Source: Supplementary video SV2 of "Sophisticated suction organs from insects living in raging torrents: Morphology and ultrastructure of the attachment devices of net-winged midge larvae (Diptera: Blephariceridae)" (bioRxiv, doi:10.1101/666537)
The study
The authors describe the suction organs that net-winged midge larvae use to hold on to rocks in fast alpine streams, using electron and confocal microscopy, X-ray tomography and live imaging. Each larva has six organs. Each has a suction disc that meets the surface, with a central opening to a chamber containing a piston, and a V-shaped cut (V-notch) at its anterior side.

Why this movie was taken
It shows the contact zone of a suction organ of a live, wild-collected Liponeura cordata larva (species as given in the caption) on a glass coverslip with a little water. It is a single greyscale view by interference reflection microscopy under green light (546 nm), with no stain. Black means close contact with the glass, white slightly further away, grey further still. Frame interval and playback speed are not stated, and no clock is printed. Scale bar 15 µm.

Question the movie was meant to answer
Which parts of the suction disc come close to the glass in a living larva, and how does this contact look over time?

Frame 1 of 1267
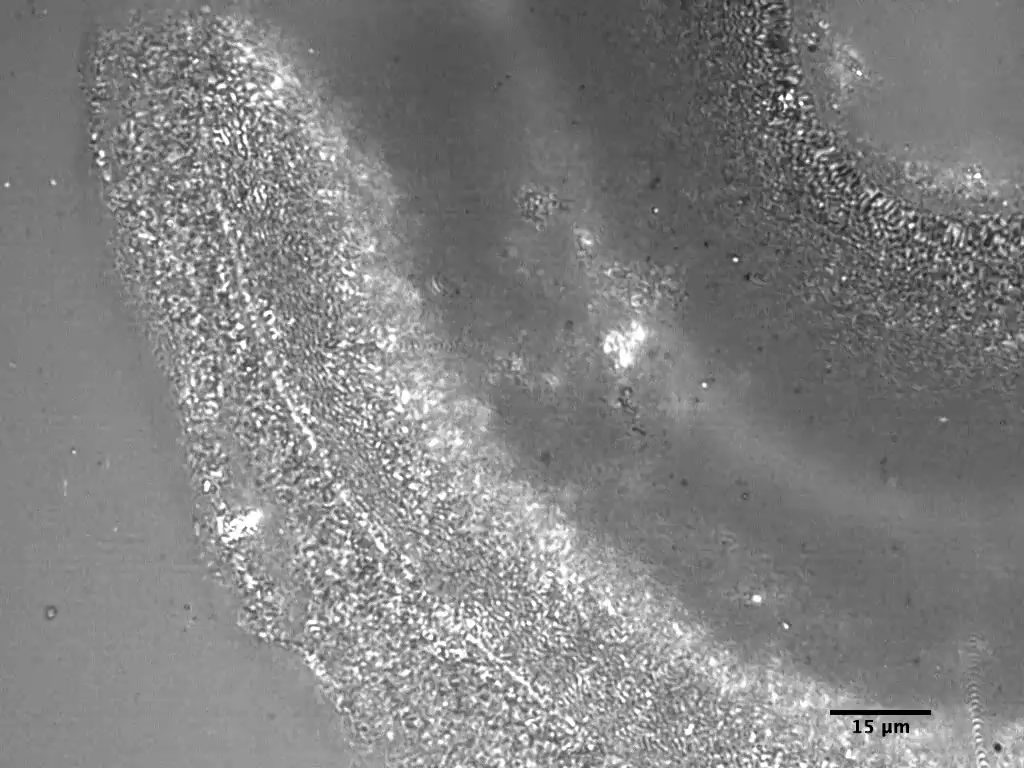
A net-winged midge larva holds to rock in torrents with six suction organs. In each, muscles raise a piston inside a chamber, lowering the pressure beneath a flexible cuticular disc, which must seal its margin against inflow. The disc's underside bears dense microtrichia, tiny cuticular spines thought to resist sliding, and the V-notch is thought to open the seal for release. This movie asks which of these surfaces come near glass in a living larva, and whether that contact holds or shifts.

The disc is already against the coverslip, and only part of it is in view. Its margin forms a broad belt, roughly 40 µm wide, where fine dark and bright points are packed together. These are probably microtrichia tips and the small gaps between them, so contact here is a mosaic rather than one continuous film. A thin bright line along the belt probably marks the disc's sealing rim, which in this species is a single row of flat microtrichia (PMC8565926). The outer part of the belt would then be the fringe layer, which in relatives lies outside the seal. Inward, the disc arches away, leaving a smooth grey zone. Contact returns in a second, coarser arc, probably the border of the central opening. Near the outer edge a bright clump, perhaps trapped grit, sits beside a patch with few contact points, so the cuticle may be propped up locally. One frame cannot show whether the piston is pulling.

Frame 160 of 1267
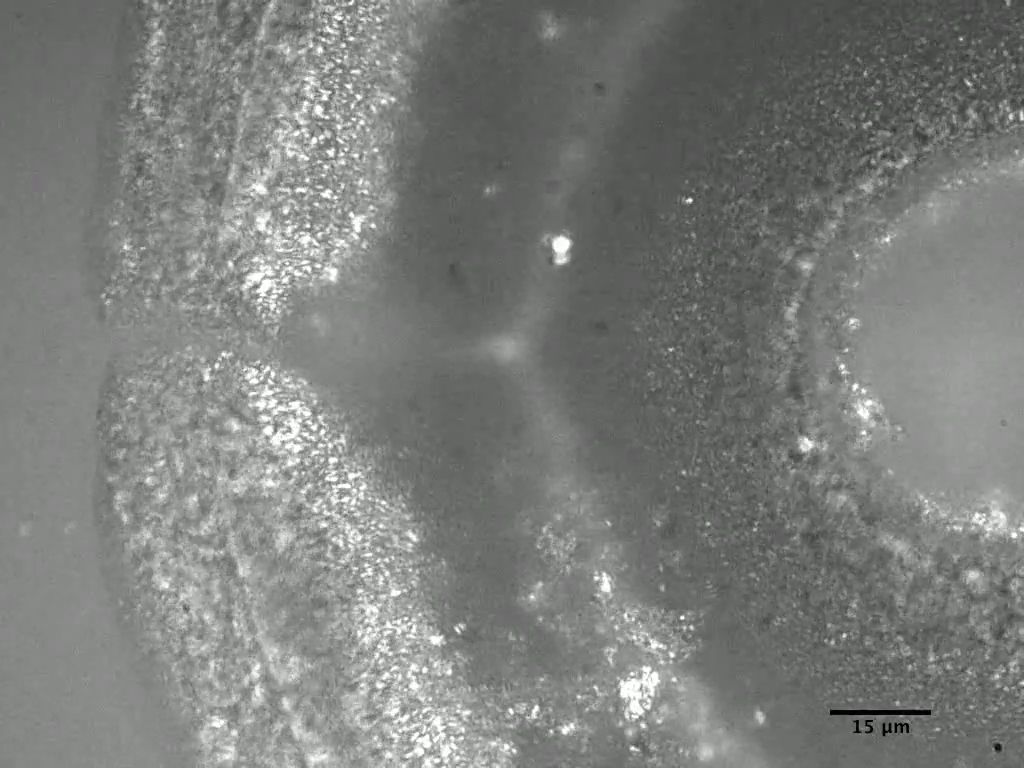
The disc stays attached and still; what changes is the view, which slides along the margin to the V-notch. The larva has not slid, because two specks outside the disc shift by the same distance and direction as the bright clump beneath it. The rounded end of the belt seen earlier was therefore one lip of the notch, and the rim now resumes on the other side.

Contact points run right up to both lips, leaving a mostly grey gap about 5 µm wide that flares inward. The cuticle there stands off the glass or is absent, making the notch a likely weak spot in the seal, yet it shows no clear opening or closing. A pale line from the notch meets a forked band, probably ribs or folds in the cuticle. The inner arc now clearly borders the central opening.

The dark contact points fade late, but the specks blur too, so this is probably refocusing, not detachment.

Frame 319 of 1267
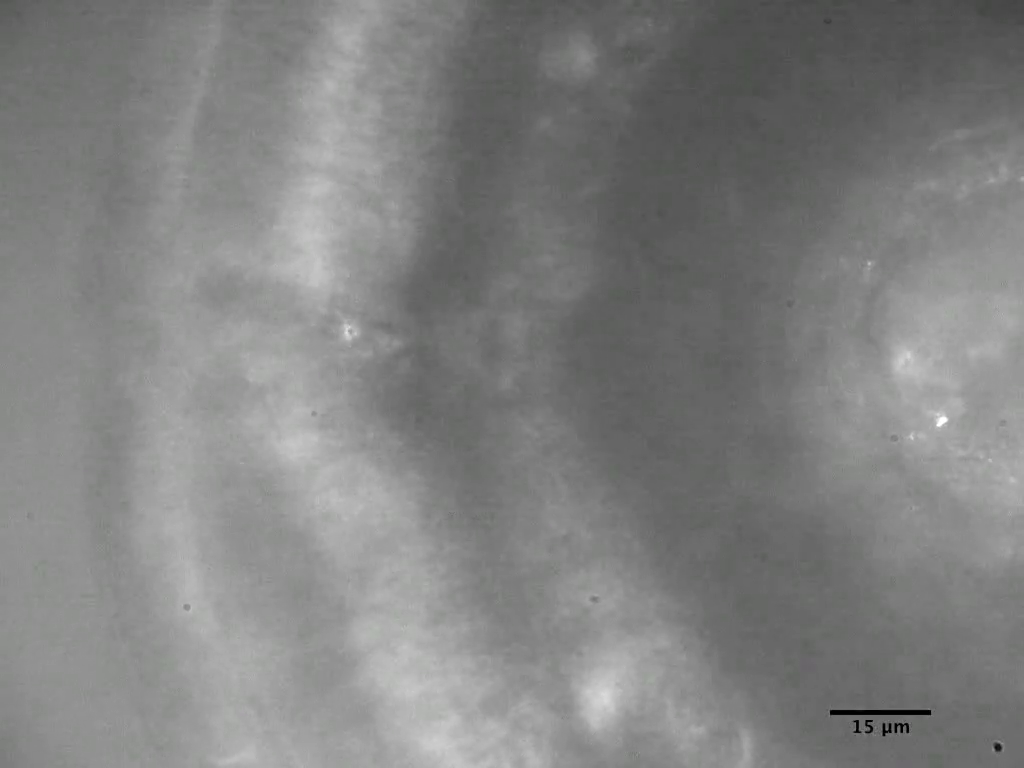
The disc still appears seated and still; the focus has probably moved up from the glass into the organ, turning a contact map into a rough depth series. Simple peeling should blur the underside without bringing new structures into focus one after another, and the rim, notch and forked band keep their positions. This supports the earlier refocusing reading, but contact itself can no longer be judged.

As the contact points fade, fine bright grains sharpen along the forked band, so this is probably a fold or ridge held above the glass, carrying small projections or trapped particles. The margin then shows closely spaced radial striations, probably stiffening elements within the cuticle. Such ribs could let a thin rim bend to follow rock yet resist collapsing inward under suction.

The notch persists here as a dark cleft with a bright point at its inner end, possibly a muscle attachment or just a particle. The later frames barely change, with no visible notch opening or clear piston stroke.

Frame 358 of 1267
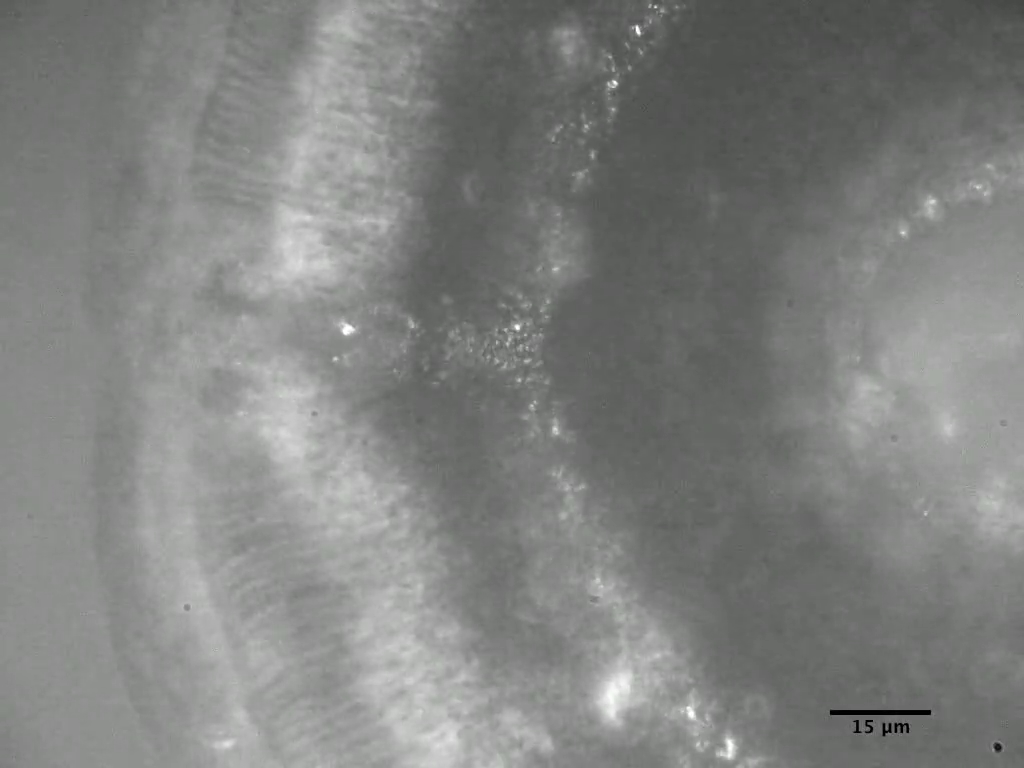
The organ keeps its grip while the focus probably returns toward the glass: radial ribs in the margin sharpen first, then grains along the forked band, reversing the earlier order. Nothing shifts sideways, so the rim, notch and band probably kept their arrangement throughout. This places the ribs farther from the glass than the grains, consistent with stiffening inside or above the disc's contact surface.

The grains form a dense patch inward of the notch and continue along both arms of the fork. That repeated distribution favours small cuticular projections, perhaps microtrichia held off the glass, over scattered grit, though reflections alone cannot settle it.

At the central opening, a row of points along the border sharpens as a bright spot within it blurs in place. The spot therefore probably lies deeper, perhaps on the piston or chamber wall; its fading is no evidence of a piston stroke. The notch remains a dark cleft, with no clear opening.

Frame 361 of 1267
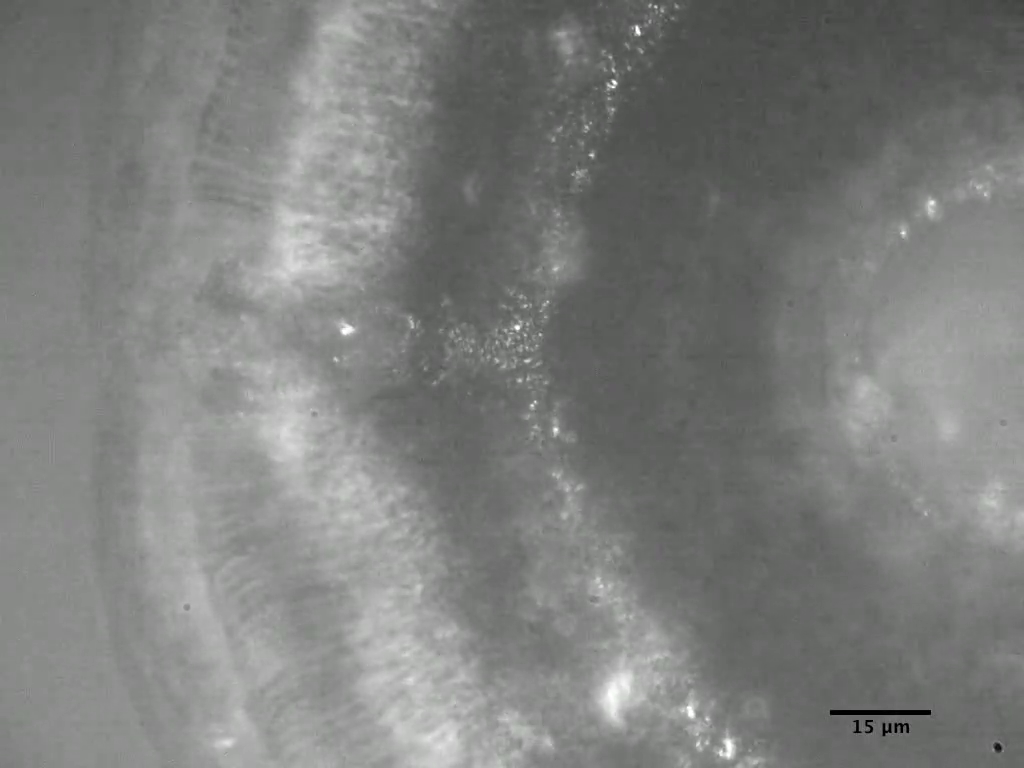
The organ remains seated over these three frames. The grains on the forked band, the points bordering the central opening and the bright spot inward of the notch all keep their positions, so there is no sign of sliding, release or a piston stroke.

The change is mostly in the margin, where the radial ribs of the outer part lose contrast while the inner part turns from streaks to a finer mottle. The focus is probably still moving toward the glass, passing below the ribs into the layer under them. The mottle may be the bases of microtrichia, which would place the ribs above the spines, where they could stiffen the rim. The grains stay sharp as the ribs fade, supporting the earlier depth order.

A slight vertical flexing of the thin rim could also alter its reflections, but the notch lips do not move apart or together, so nothing suggests the larva is working the seal.

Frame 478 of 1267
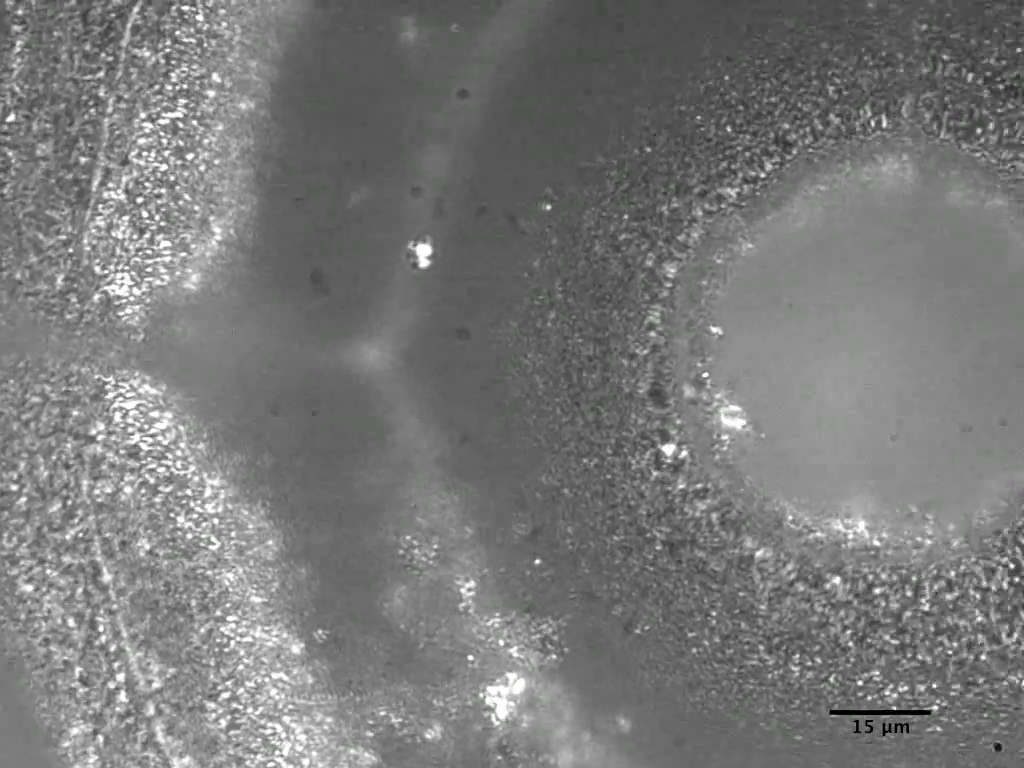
The organ has kept its grip: as the focus returns to the glass, the same contact mosaic reappears on both sides of an unchanged notch. That strongly favours refocusing over detachment as the reason it faded earlier. The whole disc then shifts sideways without deforming, probably a stage movement to show the central opening.

The disc now shows two contact zones: the margin, and a ring of points densest beside the opening and thinning outward. Between them, the cuticle holds the forked band off the glass, and its grains blur as contact sharpens. The opening is smooth at its centre, as expected where it leads into the piston chamber, although bright clumps, perhaps debris, sit just inside its notch-side edge. The inner ring may support the disc against being drawn up under suction.

The inner margin sharpens before the outer, so its microtrichia may be longer, with shafts rising farther above the glass; in a related species, long spines do lie inward of a short-spined rim (PMC8565926). The notch gap is still about 5 µm wide. Faint points between its lips came into focus just above the contact level, so cuticle may partly bridge it there.

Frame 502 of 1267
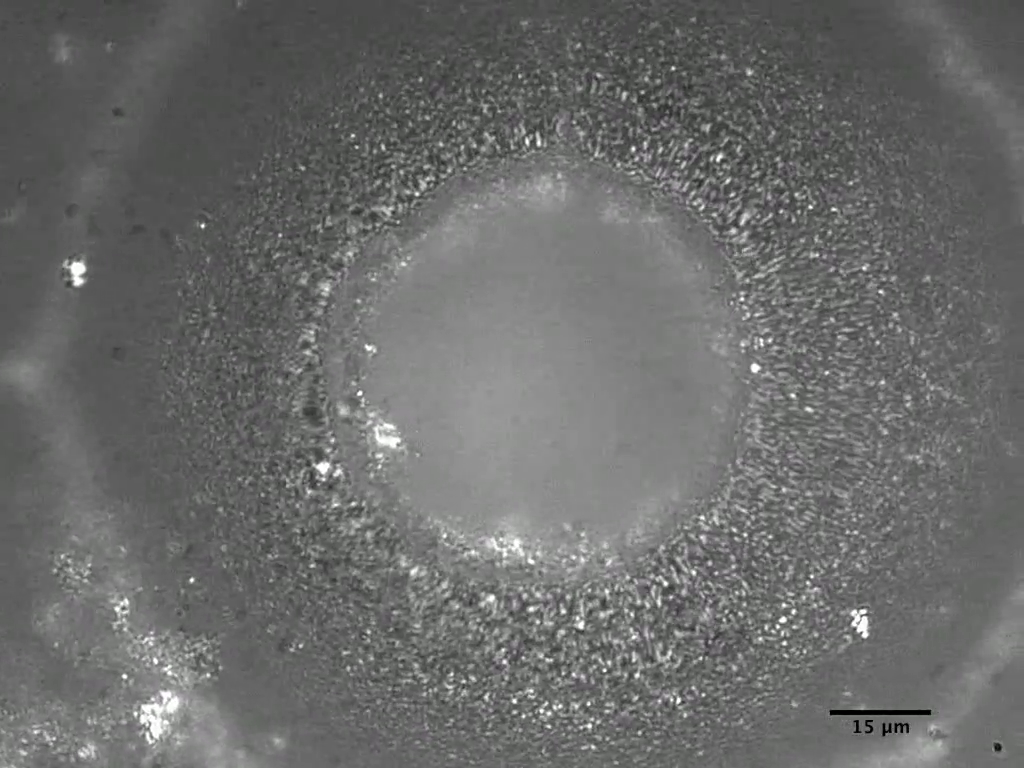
The organ still shows no sign of working its piston. The disc travels about 50 µm as a rigid unit, probably another stage movement, and the central opening keeps its size of about 60 µm. Its centre is smooth, but bright points and a clump sit just inside its notch-side edge.

The whole inner contact zone is now visible, and its points encircle the opening without a break, even on the side facing the notch. The notch therefore cuts the outer margin but not this inner ring, so water entering there would first reach the raised zone between them. Whether the ring slows further inflow is unknown, since scattered points need not form a seal.

The ring is uneven. Opposite the notch it is wider, and its points are drawn out into radial streaks. On the notch side most points are rounder, apart from a row of short bars lining the opening's border. The streaks may be microtrichia leaning along the radius, which could resist the disc being dragged inward, although slight tilt of the disc or the sideways motion just before could also produce them.

Pale bands appear on the far side too, so the forked band is probably part of a fold encircling the disc, joined by a branch from the notch.

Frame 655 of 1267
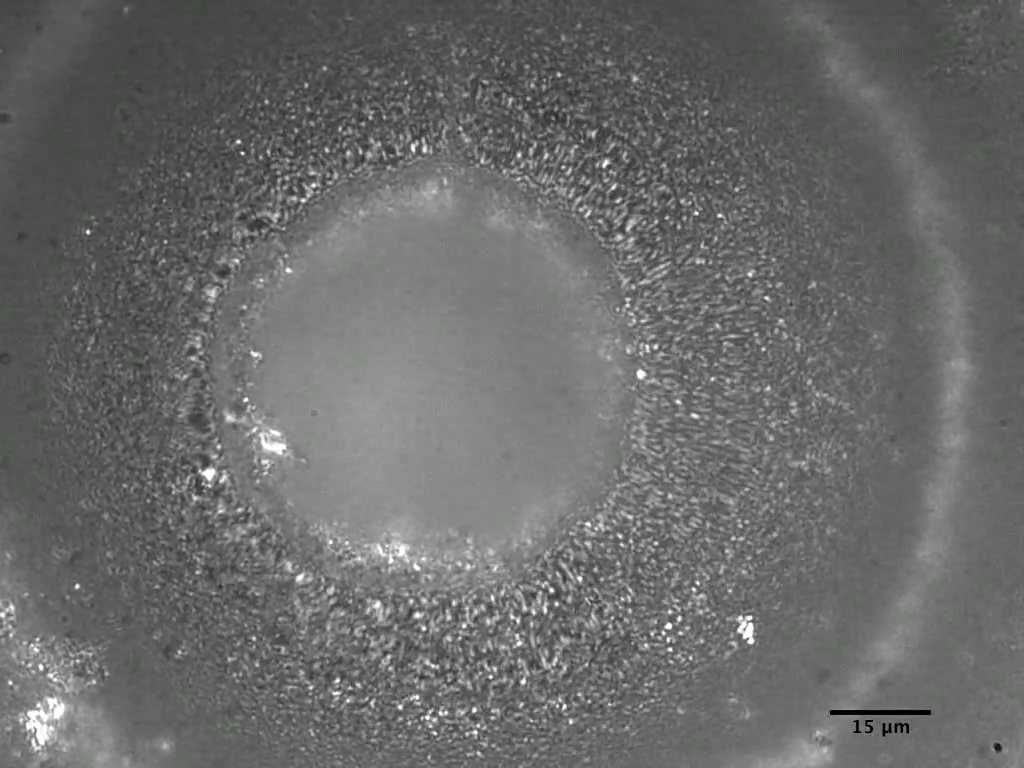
The organ holds a steady grip, with no visible piston stroke or local slip. The disc moves about 17 µm early in the interval, then stays still. Points in the inner ring, clumps at the opening and grains on the fold move together, so this is probably another stage adjustment. Once still, the opening keeps its brightness and the ring its extent; in another organ filmed for the same study, both change repeatedly. Sustained suction with little leakage would look this quiet, but so would a disc resting on its water film; contact alone cannot reveal chamber pressure.

The shift exposes a long, smooth arc of the raised fold opposite the notch, strengthening the idea that it encircles the inner contact zone. It lies about 49 µm from the opening there and about 45 to 48 µm on the notch side, so fold and opening are nearly concentric. The contact ring is not: it reaches about 30 µm outward opposite the notch but under 20 µm on the notch side, leaving less bare cuticle between ring and fold on the far side.

This far arc lacks the coarse clusters of the notch-side fold, which are probably grit. Fine grains on a raised fold would be blurred at this focus, so their absence says little. The radial streaks persist, so they are not momentary flexing, though a fixed tilt remains possible.

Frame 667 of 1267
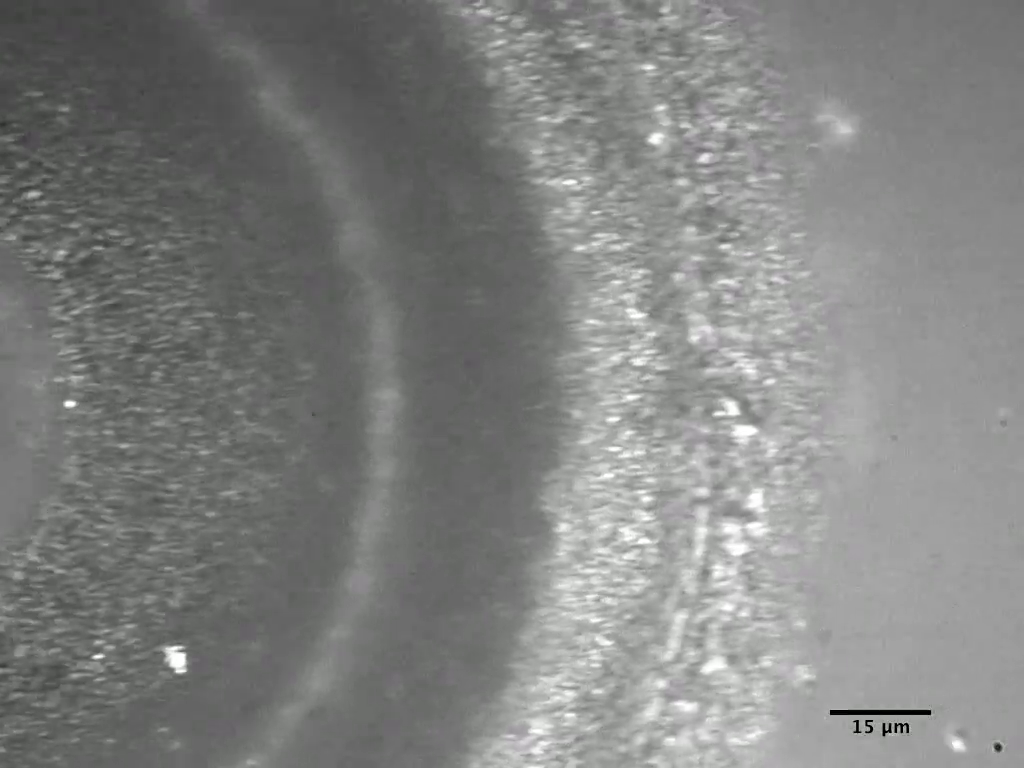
The organ remains seated as a rigid unit, and the part now revealed is the margin opposite the notch. Fold, inner ring and bright clump all travel about 85 µm together, and specks on the glass beyond the disc keep pace with them late in the move, so the stage is moving, not the larva.

The layout looks concentric: contact ring, raised fold, a smooth point-free zone about 25 µm wide, then the margin. This margin is roughly 40 µm wide and has no second notch along the visible arc, so the notch may be a local weak point in an otherwise continuous border.

Broken bright lines follow the margin's curve, at the same distance from the opening as the line near the notch. They are probably the same structure, the disc's sealing rim, in which case the outermost part of the margin is the fringe, and only the part inward of the line encloses the suction. Bright clumps just outside the line may be trapped grit or cuticle slightly off the glass. Motion now stretches the points sideways, so neither microtrichial lean nor close contact in this brighter margin can be judged until the view settles.

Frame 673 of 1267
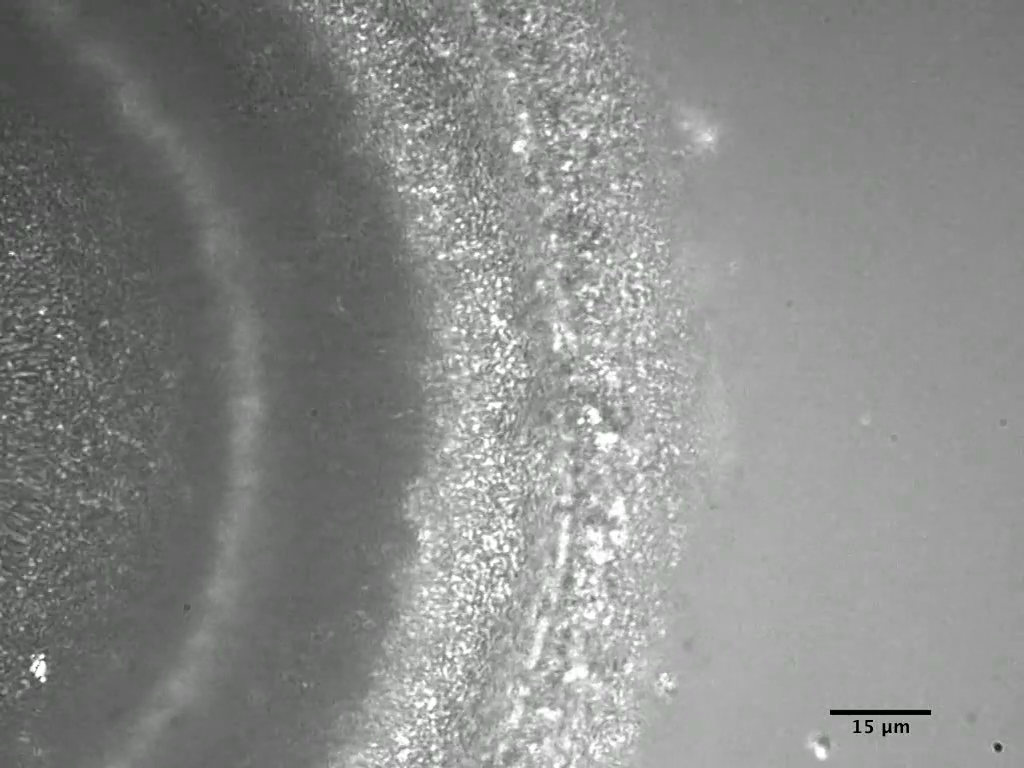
The organ still holds as a rigid unit with no sign of slip. Disc and nearby specks all travel about 20 µm together, so this is the tail of the stage movement.

As motion blur falls, the margin opposite the notch resolves into zones. Its inner part carries densely packed short, curved bright elements, probably microtrichia seen at an angle or the gaps around their shafts. A finer, duller strip follows, then the broken line, probably the sealing rim, and outside it a coarser zone with dark points and bright clumps, probably the fringe. So much brightness suggests that many of these surfaces sit just off the glass, although a focus slightly above contact would look similar.

A few thin flecks lie in the smooth zone just inside the ragged inner edge, mostly separate from it, so they may be particles or single spines. In the inner ring, streaks nearer the opening survive the sharpening, so motion blur did not create them all.

